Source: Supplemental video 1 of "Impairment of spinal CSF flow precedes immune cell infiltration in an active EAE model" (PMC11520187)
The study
The authors infuse tracers into the cerebrospinal fluid (CSF) of living, anaesthetised mice and use near-infrared imaging and tissue sections to examine CSF flow along the spine in healthy mice and in experimental autoimmune encephalomyelitis (EAE), a model of multiple sclerosis.

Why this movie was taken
It is the naïve (non-immunised) example. The study used CCR2-RFP x CX3CR1-GFP reporter mice, but those reporters are not what is imaged here. P40D800, a 40 kDa PEGylated near-infrared tracer, was infused into the left lateral ventricle of the brain. The camera views the thoracic spine (roughly vertebrae T10 to T12) through shaved, depilated skin. Single greyscale panel; brighter means more tracer signal. Arrows mark rostral (left) and caudal (right); circle 1 appears to be the measurement region. One image every 30 s, 500 ms exposure. Imaging starts within 10 min after infusion; the printed clock is acquisition time, and the video ends 60 min after infusion. Scale bar 1000 µm.

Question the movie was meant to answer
Does the tracer signal over the thoracic spine of a naïve mouse change during the recording, and if so when and where?

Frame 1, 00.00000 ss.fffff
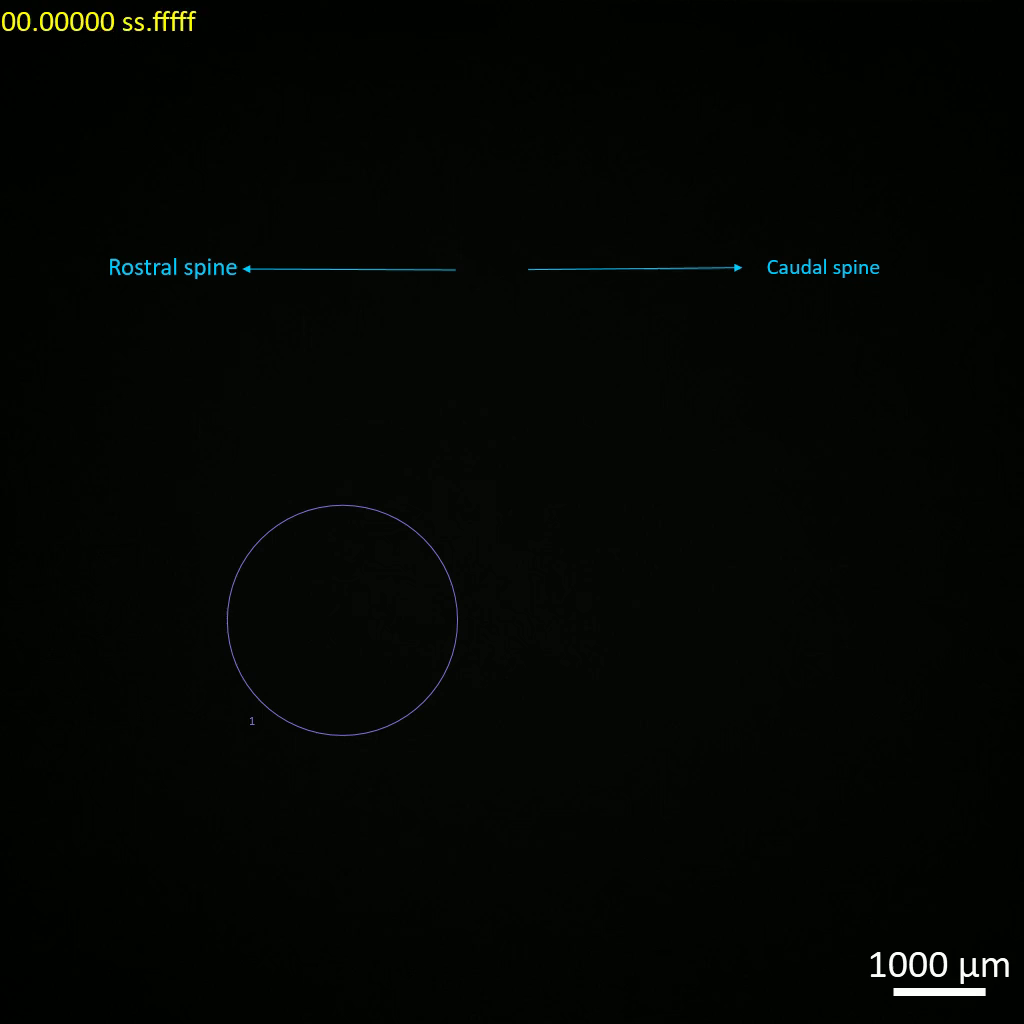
The system is the CSF space of a living mouse, running from the ventricles of the brain to the subarachnoid space around the spinal cord. The choroid plexus secretes CSF into the ventricles, and it leaves through the fourth-ventricle apertures into the cisterns at the skull base. From there, other work shows that most drains along cranial nerves to lymphatics (PMC8855808), while some moves down the spine and leaves along nerve roots, mainly at lumbosacral levels (PMC8004496). In rats, breathing moves tracer along the spinal subarachnoid space more than the heartbeat does (PMC8822685). P40D800 is a useful reporter of this traffic because PEGylated dyes of this kind largely avoid direct uptake into blood vessels (PMC5681558), so it should stay with the fluid and drain through lymphatics.

Tracer placed in the left lateral ventricle must therefore pass through the ventricles and then travel the cervical and upper thoracic canal before it reaches T10 to T12. The experiment asks whether and when it arrives in an animal without inflammation.

At clock zero, the thoracic canal shows no recognisable tracer: there is no band along the rostral–caudal axis, only a very faint rounded glow centred near the caudal side of circle 1. The companion EAE mouse starts with a similar glow, so it is probably tissue autofluorescence or the shape of the illumination. The tracer is probably still upstream, although small amounts could be hidden by bone, muscle and skin, which scatter and absorb the signal.

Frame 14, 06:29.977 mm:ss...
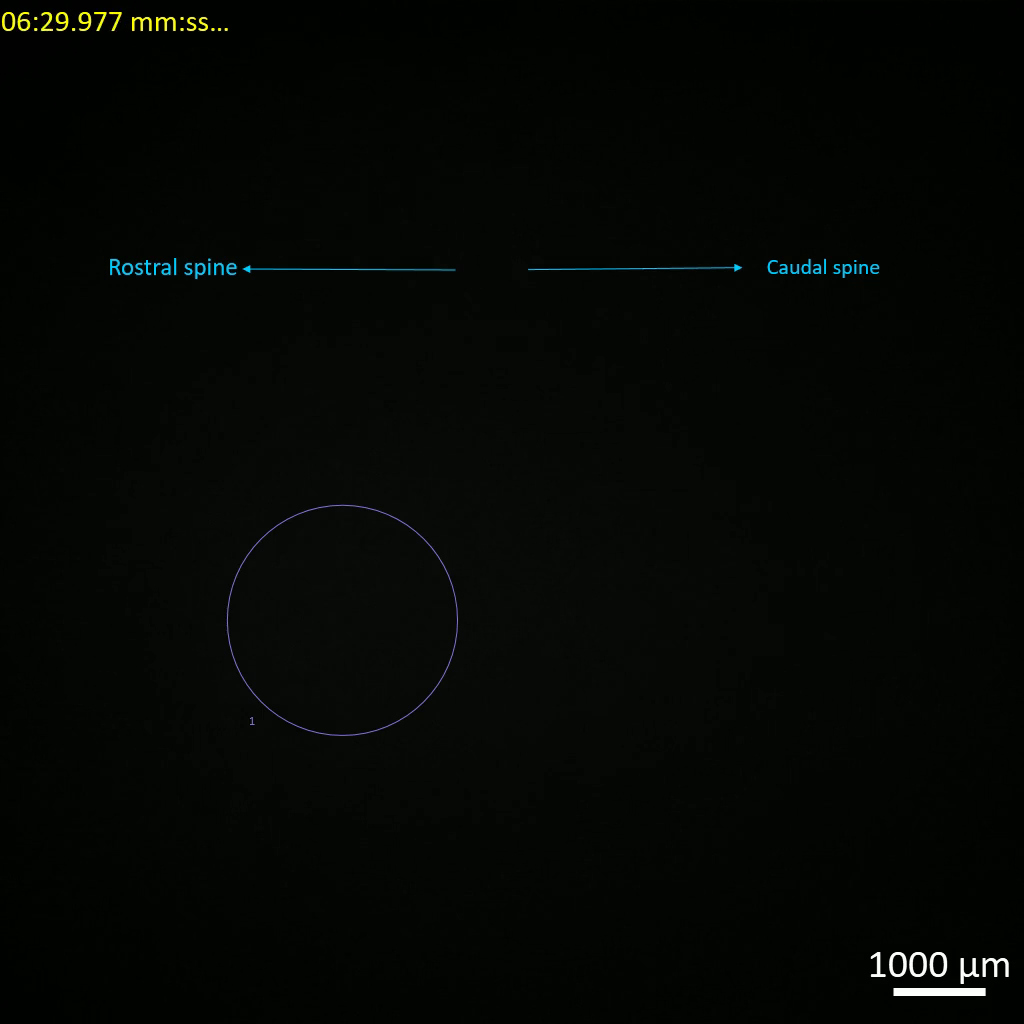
The first P40D800 is probably reaching the lower thoracic CSF space, after a short delay. The tissue in circle 1 holds level for about two minutes, then brightens faintly from about 2.5 minutes on the clock and stands about 1.7 times above its starting level by 6.5 minutes, roughly 18 minutes after infusion if the recording ends at 60.

The gain is local. The rostral field and circle 1 rise by roughly 60 to 70%, the caudal edge of the field by about 30%, and tissue far to either side by about 15 to 35%. Slow drift in illumination, or tracer already drained into blood, should lift the field more evenly, and the companion EAE mouse shows no rise over the same minutes. The signal is still close to the display's detection limit, so I hold this as probable.

No band forms along the rostral–caudal axis and no front enters from the rostral side. Bone and muscle blur the light, and the leading tracer is probably very dilute after mixing along the cervical and upper thoracic canal.

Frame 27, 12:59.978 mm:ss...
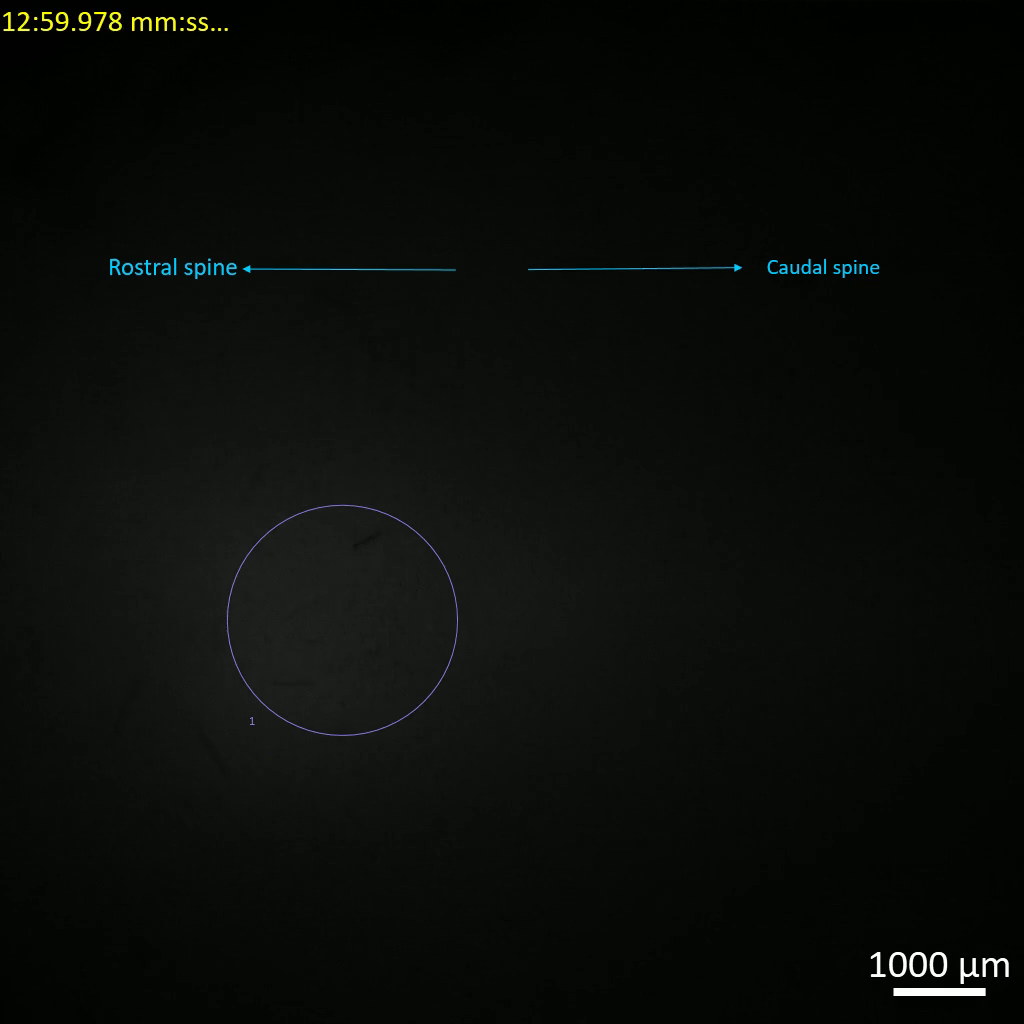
P40D800 is now clearly reaching the lower thoracic CSF space. The tissue in and around circle 1 brightens progressively, unmistakably from about ten minutes on the clock, and it is still rising at thirteen, roughly 24 minutes after infusion. The rise is graded along the spine, as expected if tracer comes down the canal from the brain: over this interval the rostral edge of the field gains about fourfold, circle 1 about threefold and the caudal edge about twofold. The rostral field and circle 1 double their starting signal at about eight minutes, and the caudal edge only at about eleven. Blood-borne tracer or illumination drift should lift the field more evenly, so neither is likely to be the main cause.

No sharp front travels caudally. Probably respiratory and cardiac pulsation mixes the tracer along the subarachnoid space while slow net movement carries it down, giving a graded, slightly delayed arrival. The glow is several millimetres wide, probably broader than the canal, because bone and muscle scatter its light. Small dark marks now silhouetted in circle 1, perhaps residual hair or pigment, fit a source beneath the skin.

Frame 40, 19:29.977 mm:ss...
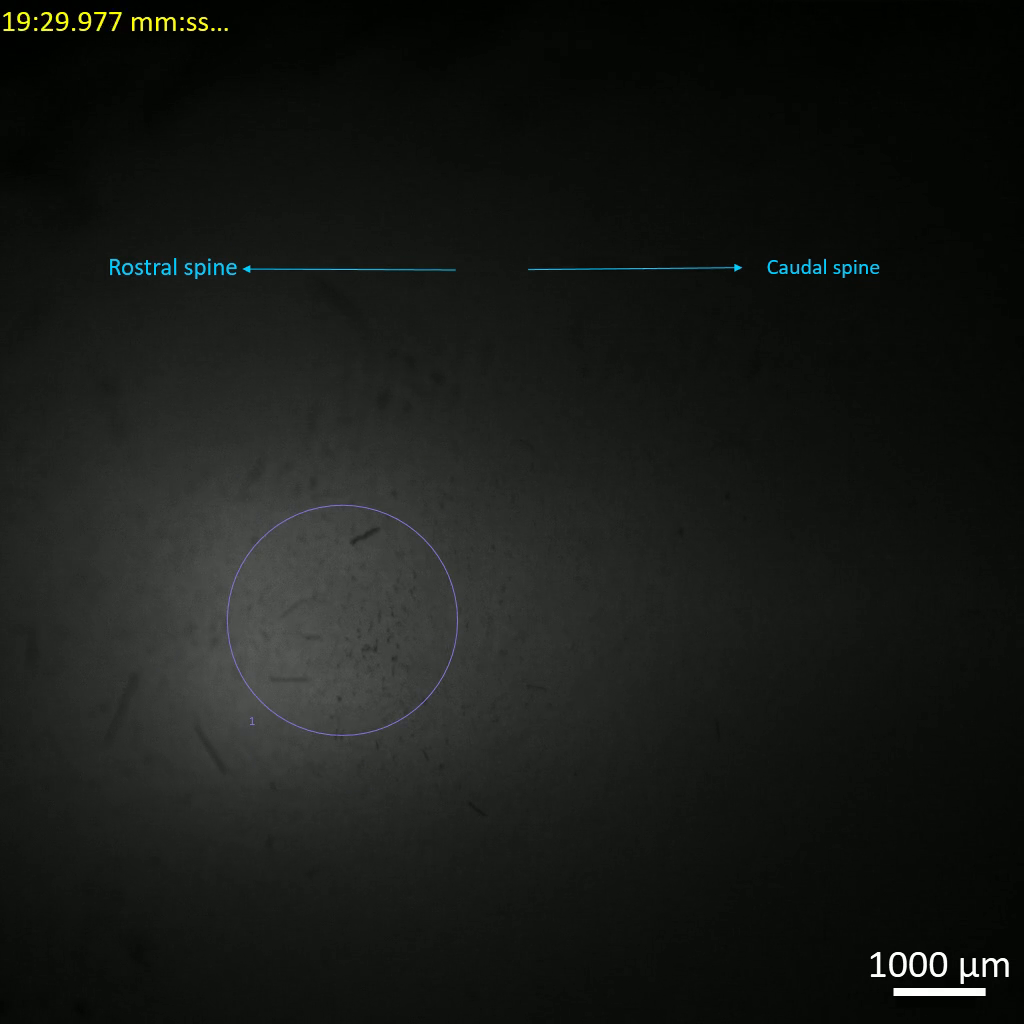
P40D800 is accumulating in the lower thoracic CSF space, and delivery now clearly exceeds local clearance. The tissue in and around circle 1 brightens gently until about fifteen minutes on the clock, then faster to about eighteen and a half. A faster rise after a slow start fits the leading, dilute tracer being followed by more concentrated CSF from upstream. In the last minute circle 1 slips by about 3% and the axis just caudal to it by about 10%, while tissue just rostral keeps rising slightly. That is too brief to call a plateau, and a small change in posture or breathing could produce it.

The glow also stretches caudally as a fading tongue at the level of circle 1, while tissue to either side stays darker. This alignment with the spinal axis strengthens the case for tracer inside the canal, probably still spreading by pulsatile mixing, since no sharp front passes. The rostral field still gains proportionally more (about 2.6-fold) than the caudal edge (about twofold), which fits supply from the brain end.

The brightest tissue lies in the rostral half of circle 1, not at the rostral edge of the field. Uneven illumination or a thinner covering of bone and muscle probably shapes this pattern, so brightness is not a direct map of concentration.

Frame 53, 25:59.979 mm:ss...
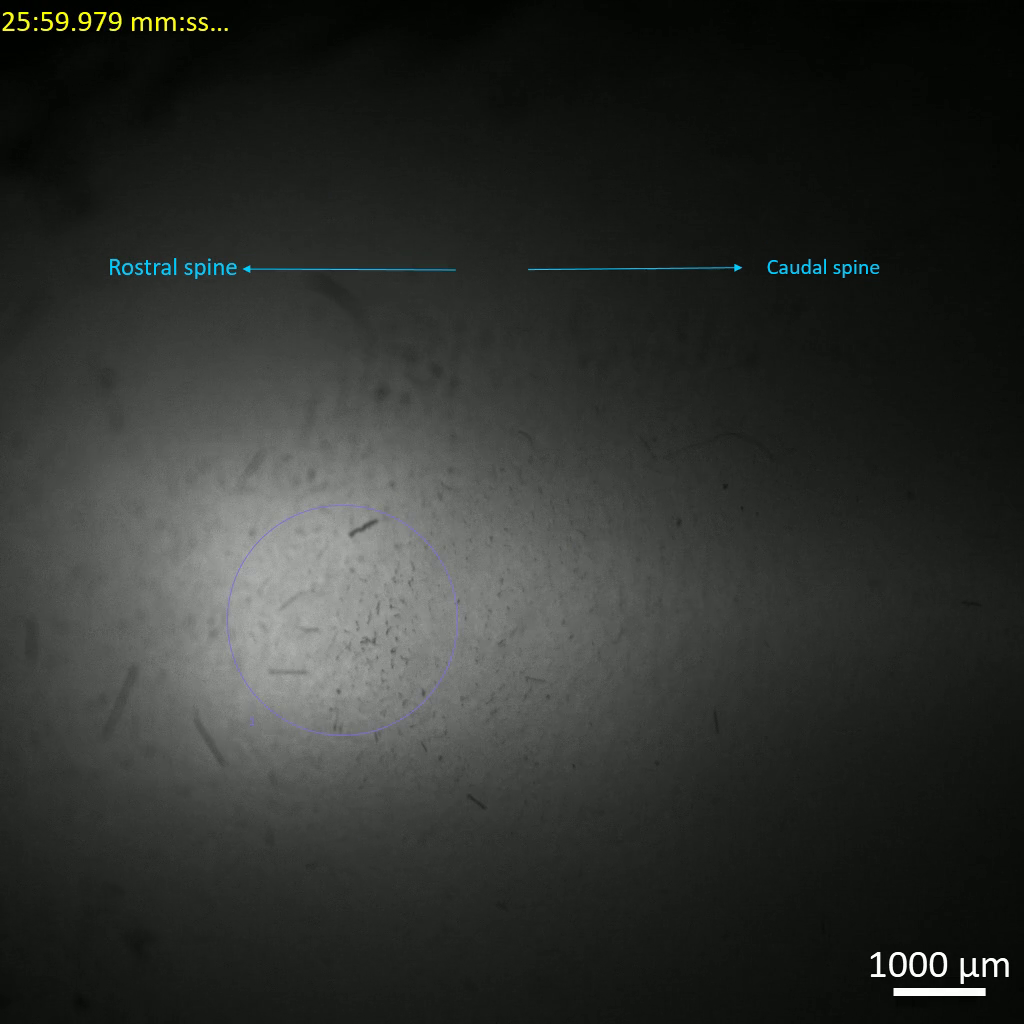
P40D800 accumulation in and caudal to circle 1 stalls briefly, then surges. Circle 1 gains only about 6% between 19.5 and 21.5 minutes on the clock, brightens by 22, then climbs steeply to about twice its earlier level by 26, roughly 37 minutes after infusion. The stall is not a complete stop in supply: tissue just rostral to circle 1 and tissue to either side rise by about 7 to 14% over the same two minutes. More concentrated CSF is probably arriving from upstream when the climb resumes. Changes in breathing or anaesthetic depth could alter pulsatile mixing, and small changes in posture could alter the light reaching the camera; none is measured here.

The canal also fills caudally: the glow now reaches the caudal edge of the field as a narrowing band along the spinal axis, about twice as bright as the tissue beside it. This favours tracer concentrated along the spinal axis over blood-borne spread. Circle 1 and the caudal axis now gain slightly more, in proportion, than the rostral edge, so the early rostral lead has stopped widening. No sharp front travels, so dispersive mixing remains likely. Skin marks shift by only about 0.1 mm, too little for sideways movement to explain the doubling.

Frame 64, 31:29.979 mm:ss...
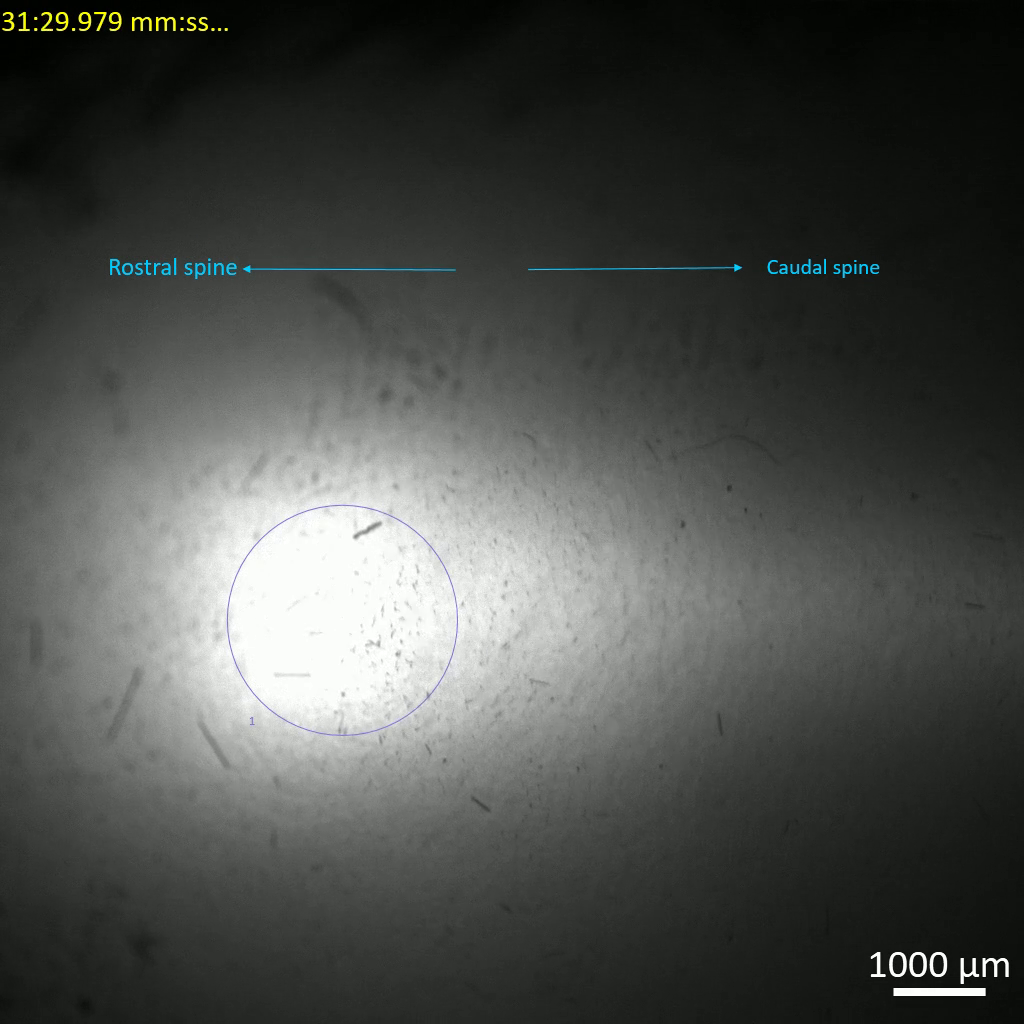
P40D800 keeps accumulating in the lower thoracic CSF space without a visible pause, and the balance of the gain now shifts caudally. The tissue in circle 1 brightens continuously from 26 minutes on the clock to 31.5, roughly 43 minutes after infusion. A more concentrated part of the infused tracer is probably still arriving from the cranial CSF.

The caudal edge of the field doubles over these minutes while the rostral edge rises by only about half, the reverse of the early pattern, when the rostral side gained most. The tapering band now stands out clearly at the caudal edge. The brightest point also moves about 0.4 mm caudally inside circle 1, toward its centre, while skin marks shift by no more than about 0.1 mm. Fixed illumination or a fixed thin spot in the overlying tissue can shape where the glow is brightest, but neither explains why the caudal side is catching up. Tracer mixing and moving slowly down the canal does.

Much of circle 1 reaches display white by the end, so further accumulation there would be hidden, and the unsaturated caudal band becomes the better readout.

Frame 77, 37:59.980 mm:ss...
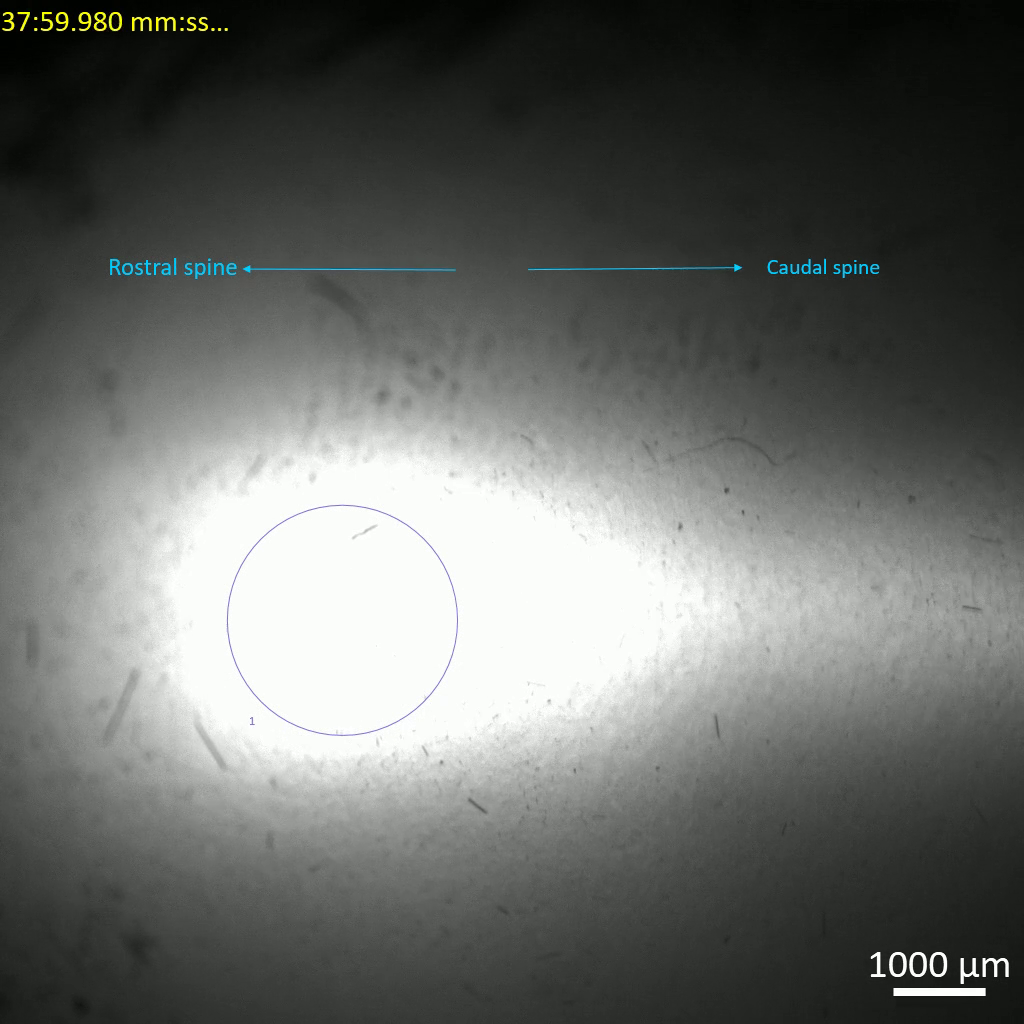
P40D800 is now loading the caudal part of this thoracic CSF segment most strongly. The caudal edge of the field rises about 2.2-fold between 31.5 and 38 minutes on the clock, roughly 49 minutes after infusion, while the rostral edge rises by only about 30%. At about 36 minutes the caudal edge becomes as bright as the rostral edge and then passes it. Delivery to the caudal canal therefore still clearly exceeds local clearance, and the steep rise has slowed little by the end of the interval.

The display-white zone extends about 3 mm farther caudally but only about 0.7 mm rostrally. Its edge is a brightness contour, not a tracer front, so its speed is not CSF velocity. The caudal band was already filled and rises along its whole length, which fits dispersive mixing plus slow net caudal movement.

The rostral edge keeps rising at nearly its earlier pace, so supply from upstream continues; its smaller proportional gain fits a part of the canal that filled earlier. Circle 1 is almost entirely display white, and only the thinning shadow of a hair-like mark inside it still suggests that tracer there is increasing.

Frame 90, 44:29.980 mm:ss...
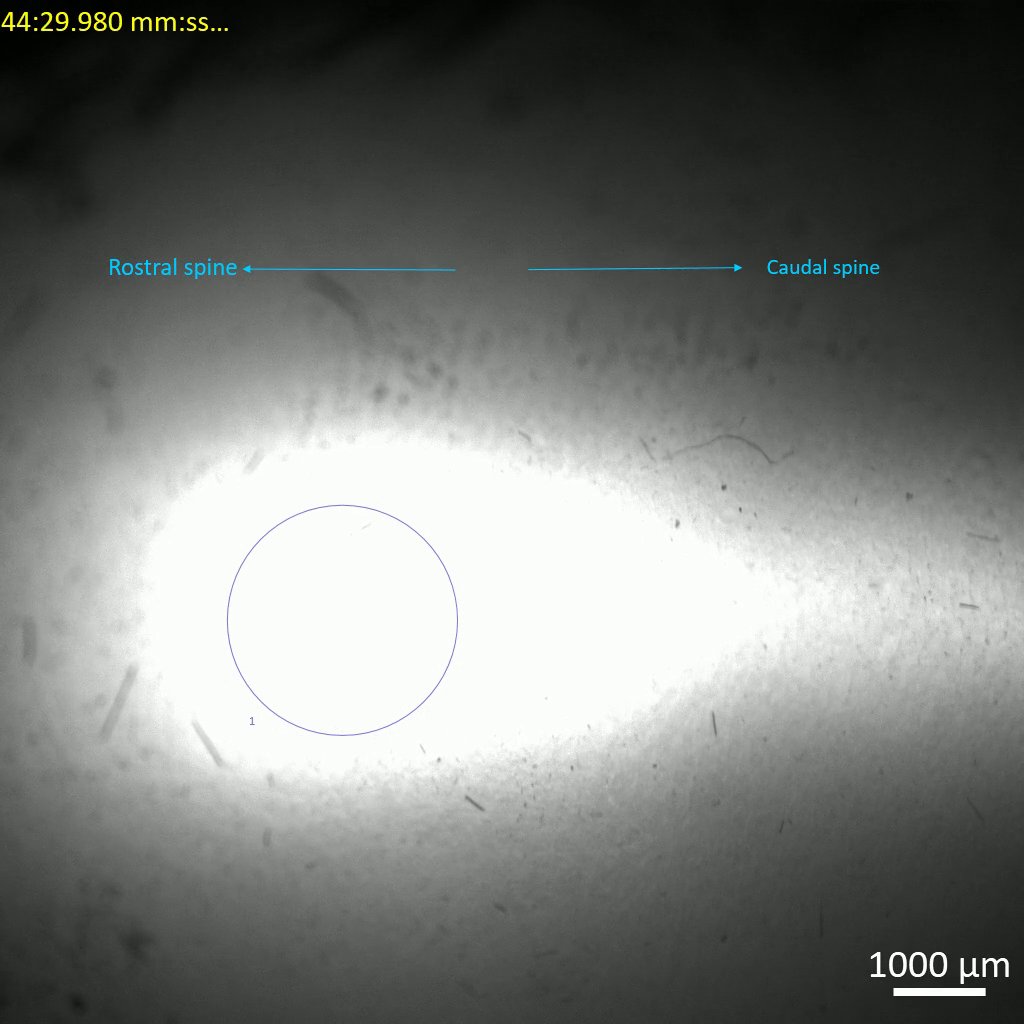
P40D800 is still accumulating in this thoracic CSF segment, but the rise is now slowing, probably because delivery only modestly exceeds local clearance. The caudal edge of the field brightens by about 16% in the two minutes to 40 minutes on the clock, then by about 18% over the next four and a half, to 44.5, roughly 56 minutes after infusion. It climbs throughout, without a pause. The display-white contour extends about 1.3 mm caudally, against about 3 mm in the previous interval. A weakening supply from cranial CSF could explain this, as could more tracer moving on caudally; the movie cannot separate them.

The rostral edge also gains about 17%, so a fall in upstream tracer is not evident. Tissue far to either side stays much darker than the axis but brightens in step with it, most simply by scatter from the canal; a small contribution from tracer in the blood cannot be excluded. The shadow of the hair-like mark inside circle 1 has nearly vanished into white, suggesting that tracer there is still increasing.

